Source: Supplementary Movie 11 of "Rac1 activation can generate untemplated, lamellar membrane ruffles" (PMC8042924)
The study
The authors combine lattice light-sheet microscopy with optogenetics in cultured human retinal pigmented epithelial (RPE1) cells. They switch on a photoactivatable Rac1 (PA-Rac1) with 445 nm light and film the membrane protrusions of the dorsal (upper) cell surface.

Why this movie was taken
It belongs to a set of two-colour recordings in which PA-Rac1 is co-expressed with one of several myosins (Myo1e, MyoX or MyoIIA). Here the myosin is Myo1e, shown in yellow. Magenta is the ruffle channel, taken to be fluorescent PA-Rac1, which also marks the membrane; where both signals are strong the colours mix to pale pink or white. Photoactivation was wide-field. It is a single panel, apparently a top view of the imaged volume. There is no printed clock or scale bar; the paper gives a time resolution of 8 s for these measurements, but the frame interval of this file and the times of light on and off are not stated.

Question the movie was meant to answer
Where is Myo1e in the cell relative to PA-Rac1 and the membrane protrusions, and how do the two signals compare over time?

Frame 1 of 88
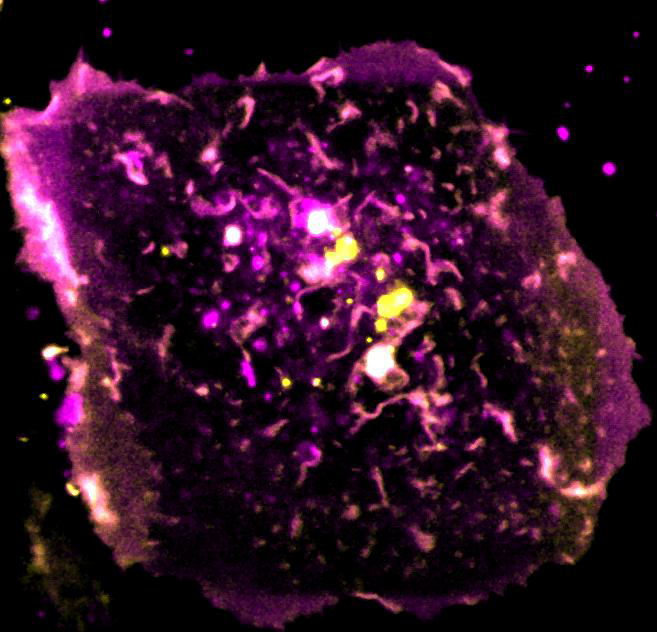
This is a single spread RPE1 cell, whose upper membrane and thin margins are shaped by actin polymerising beneath them. PA-Rac1 is Rac1 caged by a light-sensitive LOV domain. From other work, 445 nm light uncages it so it can bind effectors, and active Rac1 then drives branched actin assembly through WAVE and Arp2/3, pushing out lamellipodia and ruffles. Myo1e is a single-headed motor whose tail binds membrane lipids while its head grips actin, so it could couple the membrane to growing filaments; in other spreading cells it sits at the very tip of active lamellipodia (PMC3863413). The experiment asks whether Myo1e accompanies PA-Rac1 into these protrusions.

The cell already carries many short, curved dorsal ridges, probably small ruffles, and most contain both proteins. Both are also strong along one stretch of the margin. The broad lamella on the opposite side is PA-Rac1-dominated, with relatively more Myo1e only along its outermost line; the straight-sided Myo1e haze further in is an imaging effect. Stacked membrane in a fold can raise both signals, so overlap alone does not prove specific recruitment. Near the cell centre, puncta rich in PA-Rac1 are probably vesicles, and Myo1e-dominated clumps may be endosomal or aggregated protein. Since light timing is unstated, these ridges could be basal activity or an early response.

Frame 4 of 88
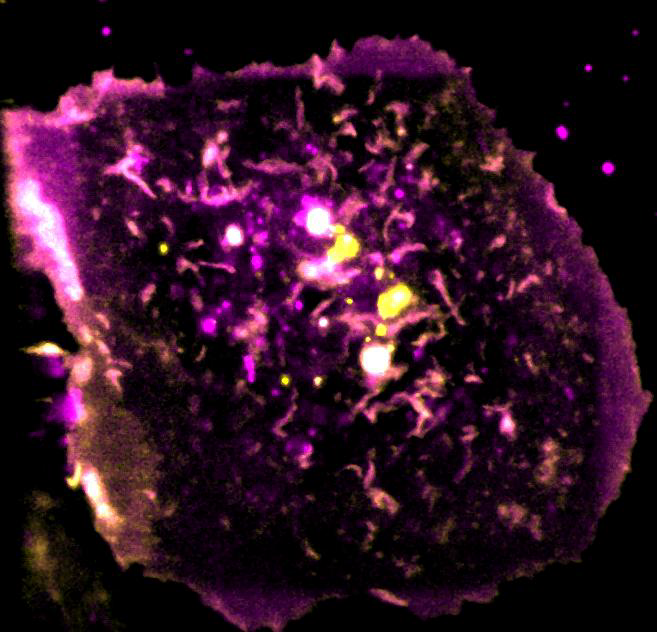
The dorsal ruffles are turning over fast, with no clear jump in their overall number, so this looks like ongoing remodelling rather than an obvious light-triggered burst. Ridges bend, split and disappear from one frame to the next, while a thin new one extends beside a small Myo1e spot left of the cell centre. If frames are 8 s apart, this is about 24 s, which fits short-lived branched-actin assembly and disassembly. New and reshaped ridges carry both proteins with no visible lag, so Myo1e probably stays with, or quickly rejoins, the membrane-actin interface. The large central clumps barely move, supporting their being internal or aggregated material.

The broad lamella advances slightly along parts of its margin, while a bright fold at its lower end disperses and the pointed opposite corner draws back. The straight-sided Myo1e haze inside the lamella is gone within a frame while the membrane around it hardly changes, so its loss does not report Myo1e leaving this region.

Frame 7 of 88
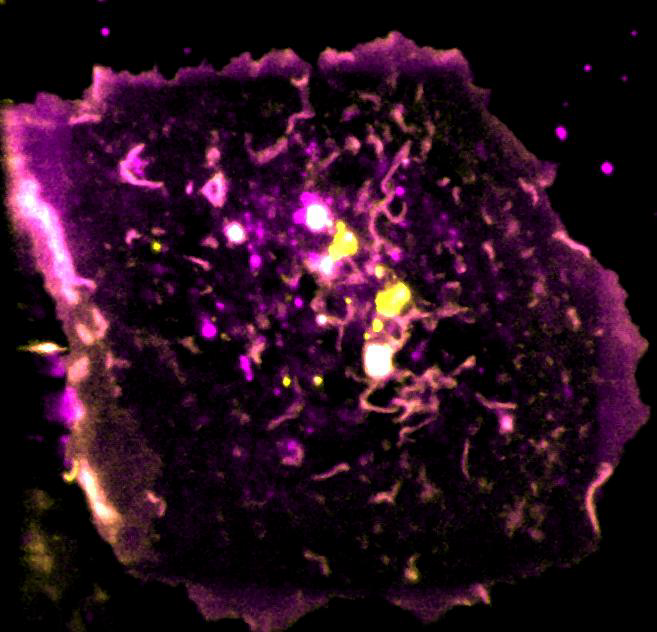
The dorsal ruffles are now organising into longer, connected folds as well as turning over. Near the upper margin, separate short ridges lengthen and bend until they form an almost continuous zigzag. Beside the central clumps, a small hook extends into a branching, looped ridge. Actin assembly probably spreads sideways along the ruffle base, although neighbouring folds meeting would look similar. PA-Rac1 and Myo1e follow these ridges together throughout, again without a visible lag.

Left of the central clumps, an open, forked ruffle contracts stepwise into a compact ring with a darker centre, its rim carrying both proteins. This could be a macropinocytic cup closing, but no internalised vesicle is visible yet.

The margin is becoming lobed: the upper edge pushes out on both sides of a notch, and the broad lamella advances in its middle while its lower flank draws back, leaving a narrow fold rich in both proteins. That edge probably lifts and folds back where adhesion is weak, so stacked membrane may contribute to its brightness.

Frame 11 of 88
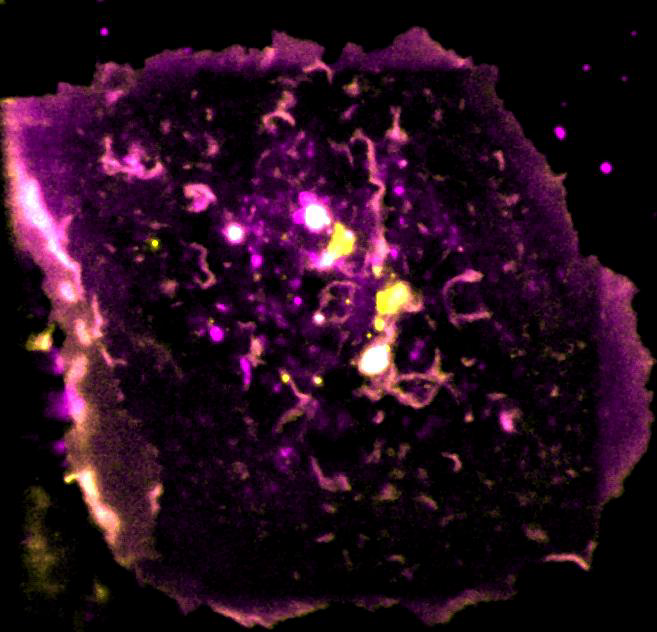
The dorsal ruffles keep rearranging into folds that straighten or curve into rims, and they are becoming sparser: ridge coverage has fallen by roughly a third since the start in both channels, so assembly is no longer keeping pace with disassembly. The ring left of the central clumps flattens, opens into a C, closes again and ends as a curl around PA-Rac1-rich membrane. It could be a cup that is still closing or a ruffle bending back on itself. The zigzag near the upper margin collapses to a short hook within about two frames, whereas the looped ridge by the clumps loses its loop and persists as a long, nearly straight fold. Circular rims also form around the centre, probably where actin assembly spreads along a curved front.

At the margin, the upper notch fills and the edge pushes out new points; the gap between the lower lobes also closes. The right-hand fold flattens and another appears at the lower corner.

Myo1e still follows these ridges, looking relatively stronger there than in the flat right lobe. Equal membrane stacking alone would not change that ratio, so Myo1e may favour actin-rich folds, although display thresholds could exaggerate this.

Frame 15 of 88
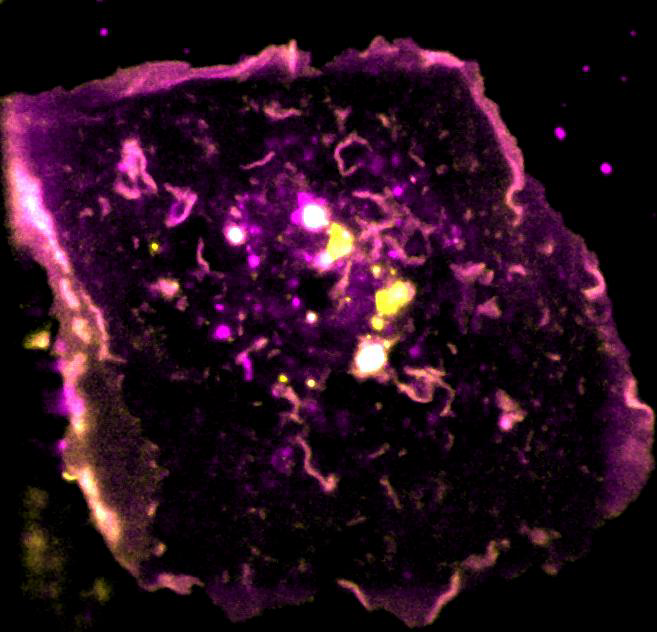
The cell is cycling its edge through protrusion, folding and renewed protrusion, while a dorsal cup closes. Left of the central clumps, the C-shaped ruffle wraps round a small pocket until PA-Rac1-rich membrane encircles a dark centre. Myo1e marks the ruffle on one side but is almost absent from the rest of that circle, so the pocket's membrane already differs from the fold that made it. Nearby, at the upper left, another curled ruffle contracts into a bright, dense body.

On the upper right margin, the edge draws back into a narrow fold rich in both proteins, then a thin, PA-Rac1-dominated lamella spreads outside it, filling the notch beside the right lobe within about three frames. That lobe next retracts along its upper edge, which brightens into a rim and then breaks into short curls with flat membrane beyond. Poorly attached lamellipodia probably lift and are carried inward by actin flow and contraction, while fresh branched actin pushes out new edge.

Myo1e becomes relatively stronger as the flat lobe turns into a folded rim, supporting its preference for folds, though display thresholds still limit this comparison.

The C-shaped ruffle right of the clumps nearly closes, then loses its back and leaves two patches, more like disassembly than engulfment.

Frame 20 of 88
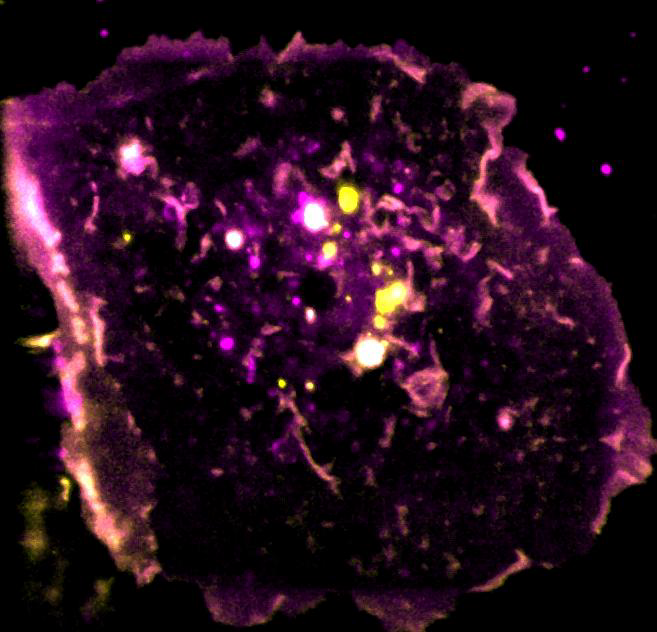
The cell appears to have pinched off a macropinosome. Left of the central clumps, a round, dark-centred body fully outlined by PA-Rac1 keeps its shape in every frame while the ruffle that enclosed it reshapes beside it. On its free side it has about a tenth of the Myo1e of nearby ruffles with equally bright PA-Rac1, as expected if Myo1e stays with the actin-rich fold and not with the internalised membrane. A cup seal cannot be seen directly in a top view, so a deep pocket still open to the surface remains possible.

One of the Myo1e-rich central bodies divides into two lobes, and within one more frame a rounded part travels toward the upper margin, leaving smaller pieces behind. That suits a deformable, transported compartment, perhaps endosomal, although an aggregate could also be dragged. It carries little PA-Rac1, so this Myo1e pool is separate from the ruffles.

Just above it, a ring-shaped ruffle shrinks to a small loop with a tail, then a patch, with no vesicle emerging. The dense body at the upper left brightens and persists, probably a ruffle collapsed onto itself.

At the upper right margin, the Myo1e-bearing fold moves inward as new lamella spreads outside it and develops its own rim. The upper left fold gives way to flat, PA-Rac1-dominated lamella.

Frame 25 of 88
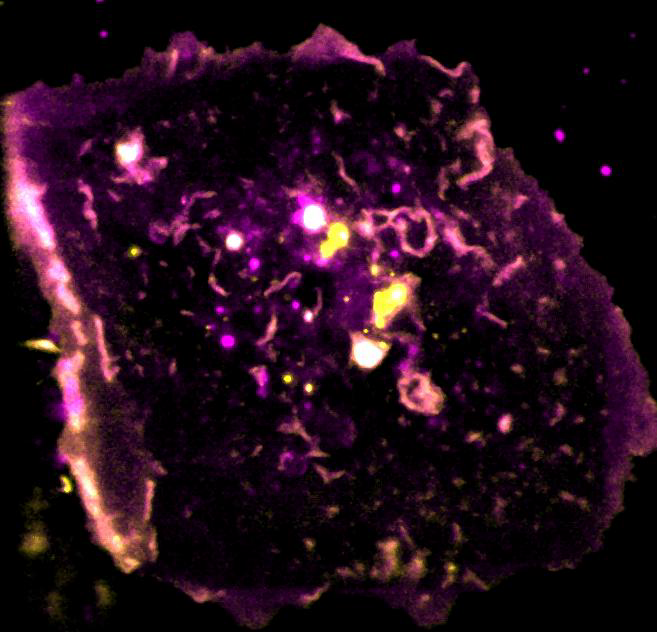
The PA-Rac1-lined vesicle left of the clumps now shifts away from its parent ruffle, keeping its round outline and dark centre for about three frames before the outline breaks up and dims at frame 24. Its membrane stays poor in Myo1e while the branched ruffle beside it carries both proteins. This supports an internalised macropinosome, and its fading could mean loss of PA-Rac1, shrinkage or sinking out of the imaged surface.

The dorsal surface is also building ring-shaped ruffles. To the right of the central clumps, a tangle of short ridges joins over about three frames into a small loop and a larger ring. The ring has a dark centre and both proteins all around its rim, and it then narrows slightly; it has not closed. The looped ruffle below the clumps, which had rounded into a filled patch, reopens as a ring, so its filling was not completed uptake.

The Myo1e-rich body that had moved off reverses at once, meets a smaller piece within two frames and stops. Reversal fits an organelle carried along the cytoskeleton better than passive drift, though fusion is not proven.

At the lower margin, flat lobes gain a rim that moves inward and breaks into patches with relatively more Myo1e, while PA-Rac1-dominated lamella lies outside. Myo1e may persist on older, folding actin.

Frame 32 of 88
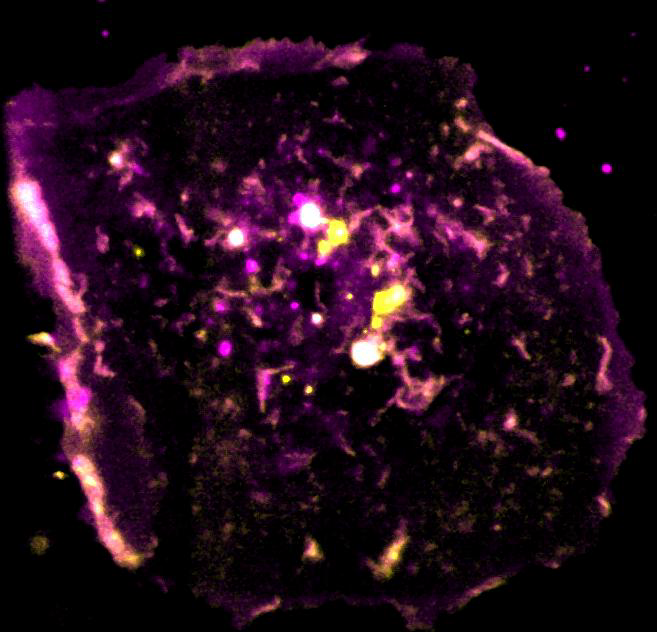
The dorsal rings are collapsing without clear uptake. The ring right of the central clumps narrows around a small spot containing both proteins within two frames, then breaks into ragged ridges. That spot could have been a forming macropinosome or a fold of the cup wall, but no distinct vesicle can be followed out of it. At the upper right margin, a curved fold rounds into a ring, then flattens to a patch. Actin probably disassembles, or the rim buckles, before the membrane seals. At the upper left, the dense body that had lasted about ten frames loosens into small ridges and shrinks to a spot, so it was collapsed ruffle membrane able to spread again rather than a sealed vesicle.

The right margin runs the protrusion-folding cycle clearly: the flat lobe gains a wavy rim rich in both proteins, which moves inward as PA-Rac1-dominated lamella spreads outside it. The pointed upper lobe withdraws into a broad folded band. Inside the lower margin, older patches condense into a Myo1e-dominated bar lasting several frames, supporting Myo1e's persistence after PA-Rac1 declines locally.

The straight-edged Myo1e haze is an imaging effect, not recruitment. The central Myo1e-rich bodies barely move, so their transport is intermittent.

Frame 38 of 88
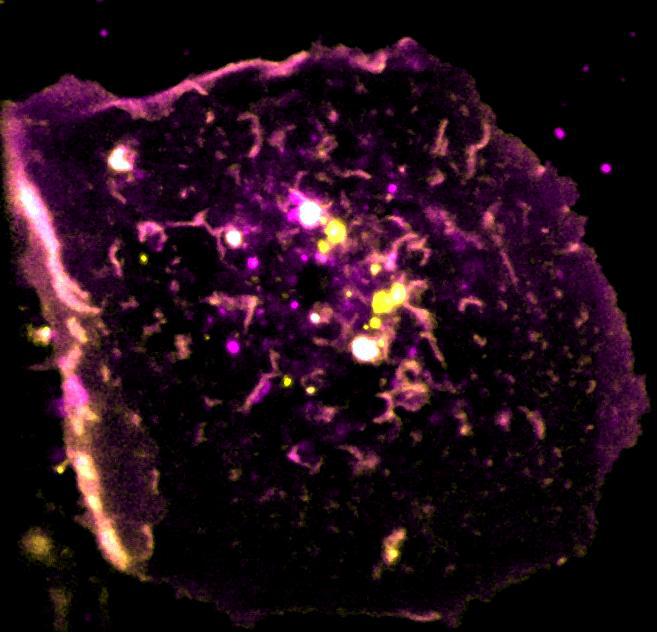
Dorsal ruffling is picking up again: ridge coverage, low since about frame 13, rises by roughly half in both channels, so actin assembly on the upper surface has strengthened. Left of the central clumps, scattered ridges connect within about two frames, and the resulting fold persists while its outer end curls into a small loop. Both proteins follow it, so actin assembly probably spreads along the ruffle base. An arched rim above the clumps is briefer: it appears, breaks into branches and leaves a short ridge within about two frames. Below and right of the clumps, the ragged ridges rebuild into adjoining rings.

Near the upper left margin, the spot left by the earlier dense body becomes a crescent and then condenses into a compact body rich in both proteins. Its reappearance at the same place suggests a ruffle repeatedly collapsing onto itself rather than uptake, and no vesicle separates.

At the upper right, lamella fills the notch and leaves curved folds inside it, while the upper edge draws back into a continuous rim. Inside the lower margin, one Myo1e-rich patch fades and the neighbouring bar shortens but stays, so Myo1e-dominated structures there differ in lifetime. With light timing unstated, the rise in ruffling cannot be tied to photoactivation.

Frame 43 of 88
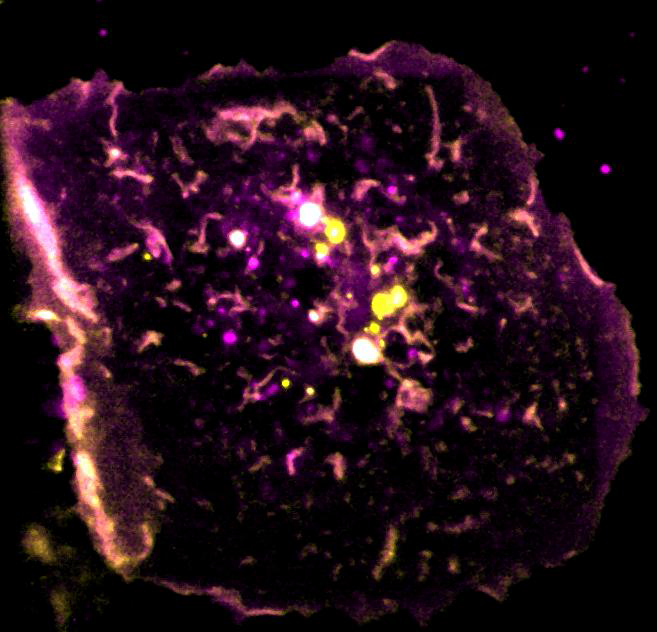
The cell is turning a withdrawn edge into dorsal ruffles. The continuous rim along the upper margin moves inward over about two frames as a broad band rich in both proteins, while spiky, PA-Rac1-dominated lamella spreads outside it. The band then breaks into a patch with branches and loops, well separated from the new edge. Retrograde actin flow and contraction probably carry it inward, so some dorsal ruffles are displaced edge folds rather than new assembly on the upper surface. Myo1e travels with this folded membrane and stays sparse in the fresh lamella behind its outermost line.

Near the upper left margin, the compact body shrinks to a small spot joined to new ridges, so its collapsed membrane is again unfolding into ruffles. The fold left of the clumps was less stable than I suggested: it breaks within about two frames, and its end loop fills, then stretches into a slanting ridge.

On the right margin, the edge draws back into a notch lined by a fresh rim. More short ridges also appear across the lower half, but without light timing this cannot be called a photoactivation response.

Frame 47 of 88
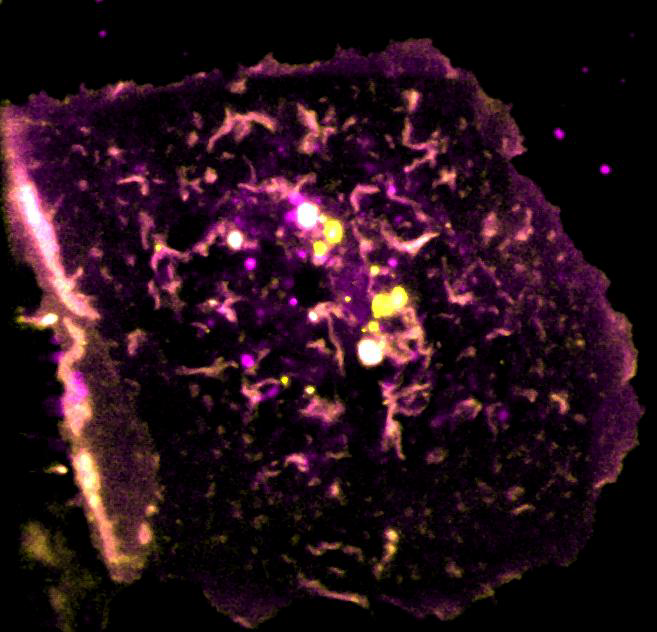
The cell is again building long dorsal folds from short ridges while recycling edge folds onto its upper surface. The broad band shed from the upper margin narrows into an arch within about two frames, then becomes a forked ridge, and its neighbouring patch branches, so the displaced fold keeps remodelling, probably through local actin turnover. Left of the upper central clumps, a short hook lengthens over several frames until it meets a neighbouring ruffle. To their right, a bowed ridge briefly nearly completes a large ring with a hook above it, then opens without uptake. Both proteins follow these changes with no visible lag.

At the lower margin, a rim moves inward and ends as separate ridges behind new lamella, repeating the edge-to-dorsal conversion. The right notch fills as its rim shifts along the edge and flattens.

A PA-Rac1-rich punctum left of the clumps barely moves, then jumps within one frame, which supports a vesicle carried intermittently, probably on microtubules. It shows little Myo1e.

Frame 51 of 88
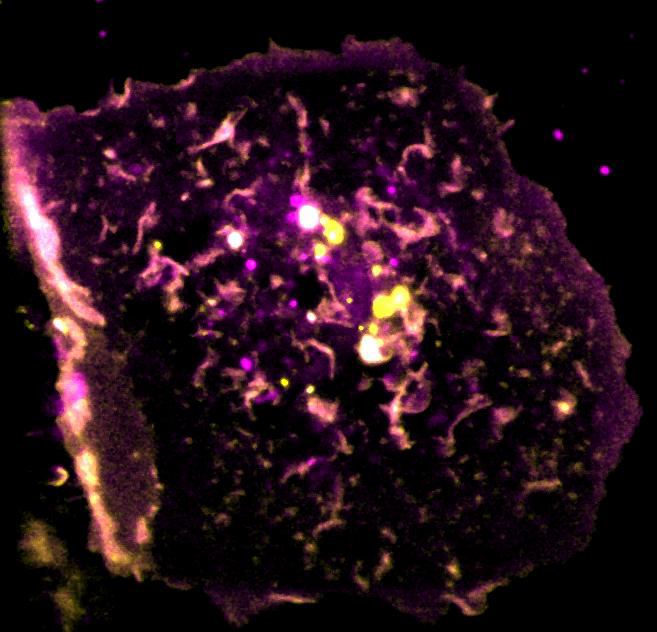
The cell now converts the fold at its upper right corner into dorsal membrane. The flat lobe there gains a rim, which curls into a hook and ends as a compact patch carrying both proteins, with PA-Rac1-dominated lamella outside it, all in about four frames. A rim at the lower right edge instead appears for one frame and flattens, so not every lifted edge is carried inward. Adhesion or local actin flow probably decides which happens.

On the dorsal surface, the forked ridge contracts into a narrow spindle, while ridges above the upper clumps align into a long chain reaching them. The arch left of those clumps lasts a few frames, then breaks to a short hook within one. The bowed ridge to their right thickens and becomes a network around small gaps. Below the lower clumps, a tangle rounds into a rim enclosing fainter PA-Rac1-rich membrane, perhaps an open cup, without visible uptake. Myo1e follows these folds, while its large central bodies stay nearly still.

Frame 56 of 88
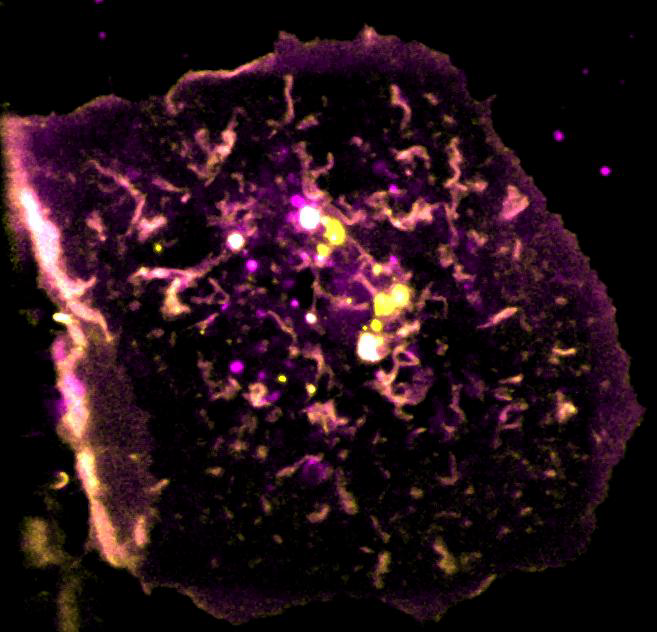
Folds shed from the cell's edge keep remodelling as dorsal ruffles. The compact patch that came off the upper right corner stretches into a curved ridge within about two frames and persists, so it probably retains active actin turnover. The fold at the lower right edge contracts into a patch, moves inward and breaks into short ridges as flat lamella remains outside. The rim along the lower margin instead flattens. At the upper left, lamella fills the indentation, and its new edge then gains a rim carrying both proteins.

On the dorsal surface, the spindle opens into a branched fan, the chain above the upper clumps splits, and the tangle to the left becomes a long forked ridge. Thin ridges now also run between the Myo1e-rich bodies. The possible cup below them remains open.

Beside a ridge farther down, membrane that was already rich in PA-Rac1 brightens and rounds over about three frames, with little Myo1e. It could be a macropinosome or a pocket beneath the ridge, but I cannot see a cup seal, so a vesicle moving into view is equally possible.

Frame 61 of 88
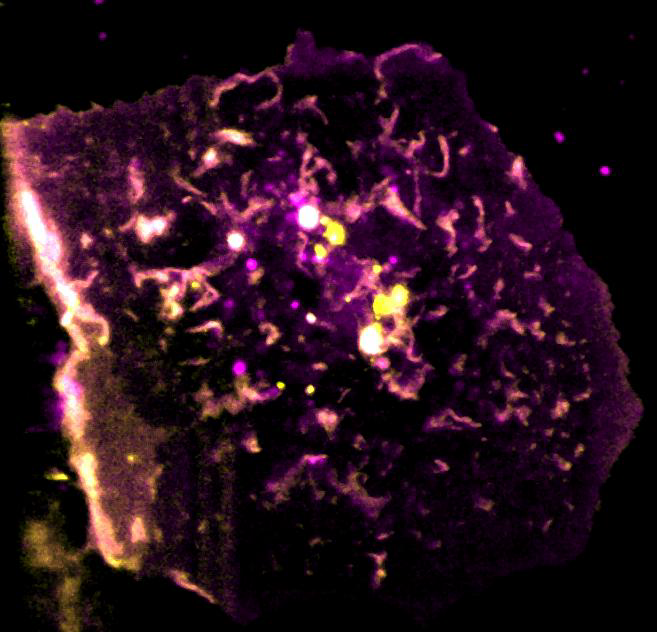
The cell is again peeling folded edge membrane onto its dorsal surface, now along the upper margin. The upper left rim moves inward, meets the upright ridge beside it within about three frames, and becomes a closed-topped arch behind fresh lamella. The upper right corner then lifts similarly, its rim joining an existing ridge. By contrast, the patch shed from that corner slides back toward the edge and narrows, so transport of folds is not always inward; slackening actin flow may let one spread outward.

On the dorsal surface, the tangle right of the upper clumps condenses into a wedge. Left of the clumps, a ruffle thickens over these frames into a dense, bright body holding both proteins, much like the collapsed ruffle seen earlier at the upper left. The cup below the lower clumps clears to a ring, then shrinks abruptly, without a separable vesicle. The rounded PA-Rac1 patch farther down fades into a ridge crest with a small spot, weakening the macropinosome reading.

Myo1e stays on these folds; its sudden drop in flat lamella follows a straight processing boundary, so it is not evidence of release.

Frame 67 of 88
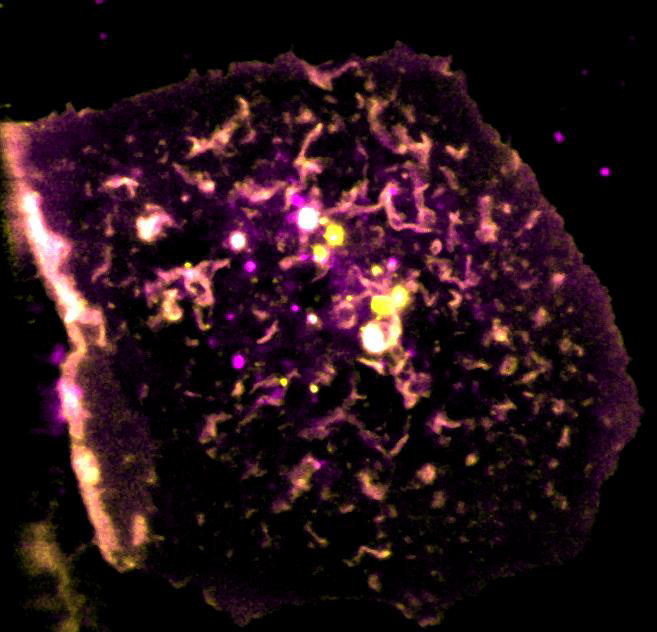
The cell is making cup-like folds by joining neighbouring ruffles, but none visibly seals. Right of the upper clumps, the wedge thins and its lower end meets an upright ridge within about three frames, then the pair widens into a U with both proteins along its walls. Actin assembly probably extends each ridge until they join. On the left, a forked ridge encloses a boxy ring that lasts about five frames, then collapses into branches without a visible vesicle. The dense body above it stays compact and bright throughout, outlasting the open ruffles around it.

Edge folds have different fates. The upper left arch opens and fades within about two frames, while a compact patch beneath it lengthens into a slanting ridge. The upper margin's pointed lobe withdraws, leaving a V-shaped fold rich in both proteins as spiky lamella spreads beside it.

Small folds and patches become more distinct across the right and lower half. The initial return of Myo1e there is largely a processing change, but the later coarsening probably reflects ruffle growth; unstated light timing prevents calling it a photoactivation response.

